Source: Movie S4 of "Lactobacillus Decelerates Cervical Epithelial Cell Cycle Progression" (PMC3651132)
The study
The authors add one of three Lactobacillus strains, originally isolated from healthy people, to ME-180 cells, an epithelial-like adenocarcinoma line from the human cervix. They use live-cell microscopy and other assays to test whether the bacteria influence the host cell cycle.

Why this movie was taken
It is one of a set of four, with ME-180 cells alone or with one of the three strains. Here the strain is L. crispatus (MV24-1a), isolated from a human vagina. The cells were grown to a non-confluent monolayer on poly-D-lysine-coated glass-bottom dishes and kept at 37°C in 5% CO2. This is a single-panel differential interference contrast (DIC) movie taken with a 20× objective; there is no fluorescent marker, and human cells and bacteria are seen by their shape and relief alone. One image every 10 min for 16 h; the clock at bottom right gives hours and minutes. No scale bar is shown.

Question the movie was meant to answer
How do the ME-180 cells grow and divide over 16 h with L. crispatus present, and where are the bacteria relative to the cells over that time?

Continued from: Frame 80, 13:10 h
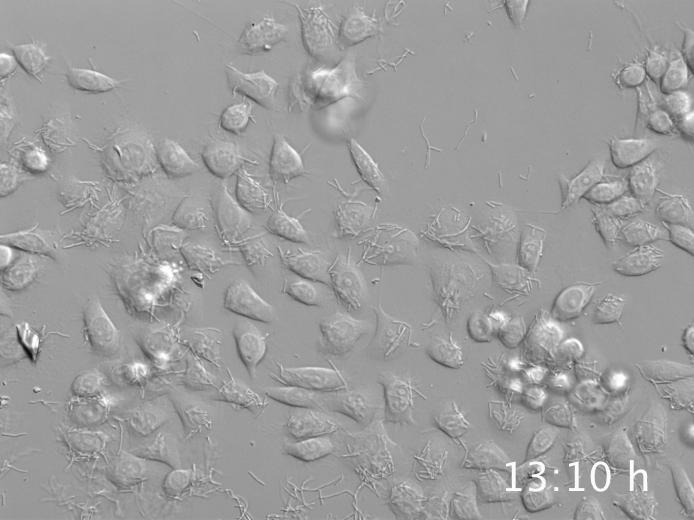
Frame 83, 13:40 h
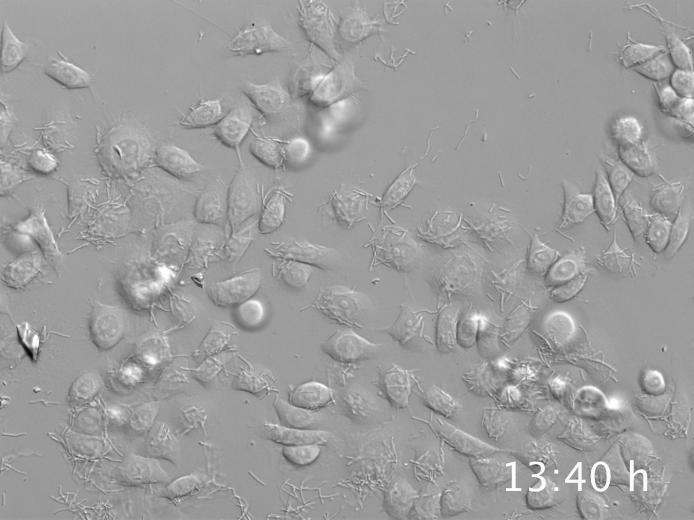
ME-180 cells are still rounding up for probable division beside *L. crispatus*, with several new candidates. A smooth upper-central cell and a flat cell in the right-hand group are balls by 13:20; a cell left of centre retracts by then and is a tall ball by 13:30. All are still uncleaved at 13:40, although the right-hand one has turned knobbly, a change that preceded cleavage in earlier cells. The broad, rod-bearing cell above the refractile cluster, heaped since about 12:00, tightens into a ball by 13:20, while rods lie on the flat material beneath it, perhaps its own retracting margin or an underlying neighbour. At far right, a spindle becomes a small ball by 13:40 beside another cell, which could be mere contraction.

The sisters that cleaved at 12:50 remain pressed together with a deep cleft between them, so their re-spreading is slow.

In the upper centre, the rod-bearing spindle shortens, then extends to the Y-shaped chain. By 13:40 its tip touches the chain, which has lost its Y shape, so the cell is beginning to collect it.

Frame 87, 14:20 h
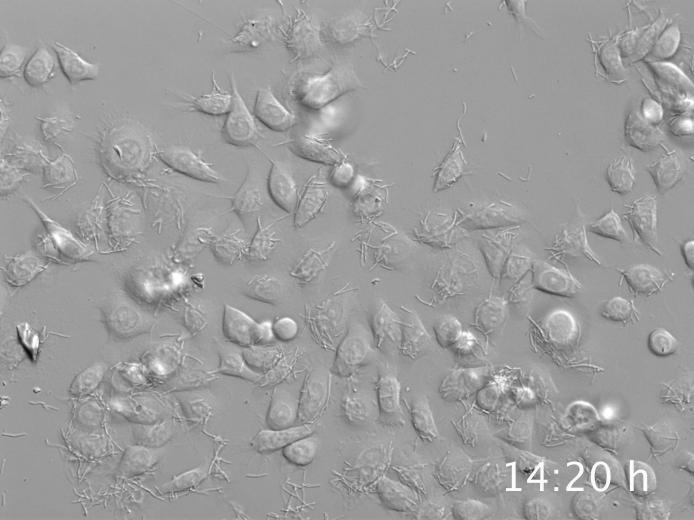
ME-180 cells keep dividing beside *L. crispatus*. The ball left of centre cleaves by about 14:00 and is two small balls by 14:10, roughly 30 minutes after rounding. The upper-central ball turns irregular at 14:00 and is two-lobed by 14:10, about 50 minutes after rounding. Both pairs are still round, before adhesions rebuild. The knobbly right-hand ball, sitting over a rod-bearing flat cell, becomes a small bright body beside a duller one by 14:10, a probable cleavage about 50 minutes after rounding.

The broad cell above the refractile cluster is still uncleaved, about two hours after it first heaped up. The far-right small ball was only contracting: it spreads to a spindle by 14:10, migrates, and is round again at 14:20. Of the sisters cleaved at 12:50, one probably becomes a smooth oval while the other stays refractile with rods radiating from it.

The upper-central rod-bearing cell shortens onto the Y-shaped chain, which is gone from the substrate by 13:50 as rods bunch on the cell. It then reaches the neighbouring straight chain, which trails from its tip by 14:20: two captures in under an hour, strong support for collection by migration.

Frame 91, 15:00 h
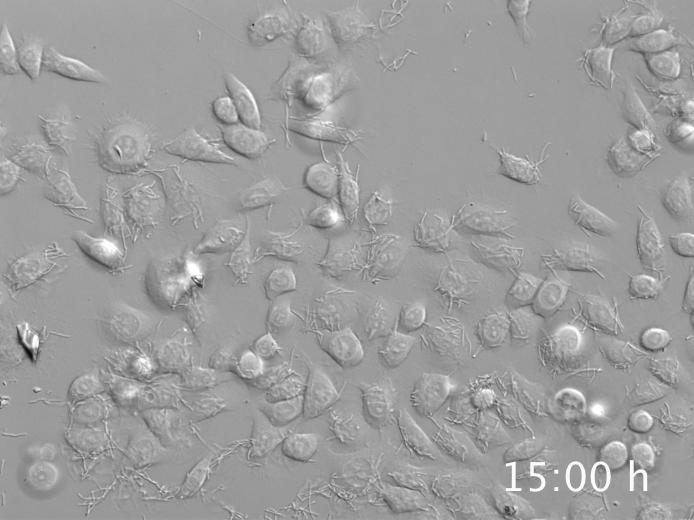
ME-180 cells keep re-spreading and rounding beside *L. crispatus*. The daughters left of centre begin flattening by 14:30 and both are spread by 14:40, so these sisters regain adhesion much faster than some earlier pairs. The slower sister from 12:50 loses its refractile, rod-studded ball shape between 14:30 and 14:50, about two hours after cleavage. A smooth cell beside the left-of-centre pair goes from flat to a tall ball between 14:30 and 14:40, a new mitotic candidate with no clear cleavage yet. Near the lower right, three balls at 15:00 are not daughters: one rounded at 14:30 and shows small blebs, one is a broad neighbour that heaped up after 14:50, and the third migrated in from the right. The upper-central daughters shift together but are slower to flatten.

The broad cell above the refractile cluster has been heaped or round for about three hours, making mitotic delay or failed adhesion more likely. A blurred round body appears at lower left only at 15:00, probably a detached cell drifting above the focal plane.

The upper-central collector shortens and turns, and its long trailing chain gives way to rods projecting from its edges, so gathered bacteria remain attached as it changes shape.

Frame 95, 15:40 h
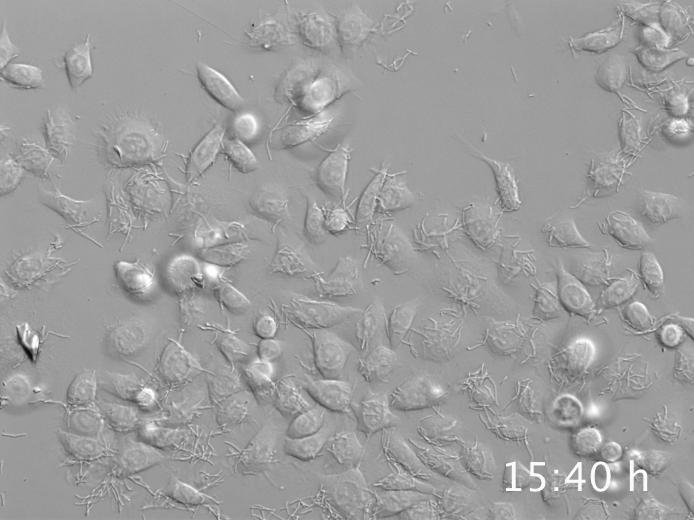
ME-180 cells are still rounding beside *L. crispatus*, and one probably divides. Of the three lower-right balls, the one round since 14:30 breaks into two knobbly lobes at 15:10, about 40 minutes later, and is two separate bodies at 15:20, probably a cleavage with cortical blebbing. The cell beneath the vacuolated lower-right body then draws itself into a smooth oval and a ball by 15:40. The lower cell of a smooth trio at upper left balls up by 15:10 and stays round. Left of centre, a broad cell under the dead refractile mass heaps into a dome by 15:20 and a taut ball by 15:30. An upper-right cell rounds by 15:20. All four are mitotic candidates. The three stacked round bodies left of centre partly reflect neighbours moving in, while a lower-left spindle shortens and extends again without dividing.

A rod-studded round body in the refractile cluster flattens by 15:20 with its bacteria attached, so at least some of that cluster was alive and only slow to adhere. The round cell above the cluster is still uncleaved, favouring arrest or failed adhesion.

The upper-central collector stretches into a spindle trailing a thin tail, its rods still attached, while nearby bare ground stays nearly empty.

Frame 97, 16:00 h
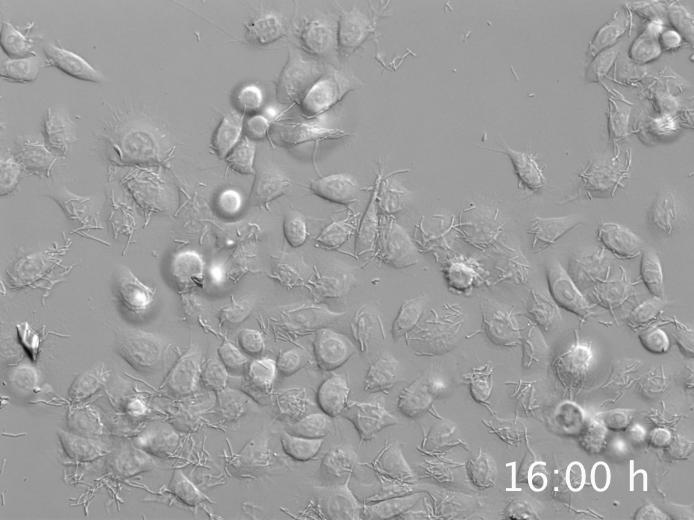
ME-180 cells are still dividing beside *L. crispatus* as the movie ends. In the upper-left group, the ball formed at 15:10 turns lumpy at 15:50 and gives way to a smaller round body beside a bright, out-of-focus one by 16:00, a probable cleavage about 40-50 minutes after rounding. At upper right, the cell that rounded at 15:20 is two bright bodies by 15:50, another probable cleavage after about 30 minutes. A spindle beside the upper-left ball rounds by 15:50, and a rod-covered cell right of centre heaps into a knobbly ball by 16:00; either could be entering mitosis or contracting. A smooth ball below the upper-left group appears by 15:50, its origin unclear.

The broad left-hand ball remains uncleaved. The long-rounded cell above the refractile cluster turns knobbly from 15:50, and the newly rounded lower-right cell does so too; blebbing before cleavage and early death look alike here.

The upper-central collector contracts but keeps its rods. Over 16 hours, bacteria became concentrated on motile cells without preventing division; whether they slow it requires division counts against ME-180 cells alone.

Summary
ME-180 cells grip the substrate, crawl, round up to divide and re-spread, while non-motile *L. crispatus* rods go where contact, cell movement and the medium take them. At 00:00 most cells lay flat and rods were scattered over cells and bare substrate. By 01:30 cells were changing shape, moving and gaining rods, and by 07:00 many carried dense coats. Much of the upper bare ground cleared not gradually but in one step, when whole meshes of chains lifted off between 03:50 and 04:10. I saw no unambiguous cleavage until 05:40, though a cell cut off by the lower edge may have divided at 02:40. Divisions then recurred to the end, with rounding to cleavage mostly taking 30-60 minutes, and about 90 in one cell. Daughters usually re-spread, some within half an hour, others after two hours. Rounding alone was a poor sign of mitosis, since several cells simply contracted and flattened again. A few cells probably died: one burst into blebs and fragments at 04:10, its partner stayed round and became vacuolated by 11:50, and a ball round since the start blebbed at 11:20. By 16:00 the population looked denser, probably through division plus some migration into view.

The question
The movie answers this partly. It clearly shows ME-180 cells migrating, dividing and re-spreading beside *L. crispatus*, including cells with rods attached (cleavages at 09:30, 11:40 and 12:00-12:10). It also shows where the bacteria go: scattered at 00:00, largely on or beside cells by 07:00, and still there at 13:10 and 16:00. Substrate chains come and go: those at lower left lift off by 07:50, and new rods settle there from about 10:00. Some cells stay nearly bare. It cannot show whether bacteria change the cell cycle: cells cross the field edge, and DIC does not reveal G1, S or G2. In the companion movie of ME-180 cells alone, a cell rounded by 02:30 and was two by 03:10, so handling need not delay division until 05:40; but that is one event in a denser field, not a rate.

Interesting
1. Moving cells seem to harvest bacteria. An upper-central spindle took up a Y-shaped chain at 13:40-13:50 and had the next chain trailing from its tip by 14:20. I am confident of these captures, less of their overall share, because most upper chains simply detached at about 04:00. Tracking labelled rods while blocking actin or myosin would test this, as would adhesin mutants.

2. Bacterial load differs greatly between neighbours: smooth and rod-covered cells lie side by side at 13:10 and 16:00, and one sister at 10:00 looked nearly bare while the other was fringed. The variation is clear, its cause is not. Unequal sharing at division, contact history or different surface receptors could explain it. Those sisters also stayed joined by a thread until about 11:20, probably a late-cut bridge. Lineage tracking with fluorescent bacteria and a cell-cycle reporter would also test whether load predicts cycle length.

3. *L. crispatus* did not visibly overgrow the dish in 16 hours. Near the lower edge, rod cover on bare ground rose for about two hours, then stayed roughly level. Growth may be limited by medium or oxygen, or hidden by detachment and crowding on cells. I am moderately sure there was no bloom, unsure why. Plate counts of free and attached bacteria, with pH and a cell-free dish, would tell.

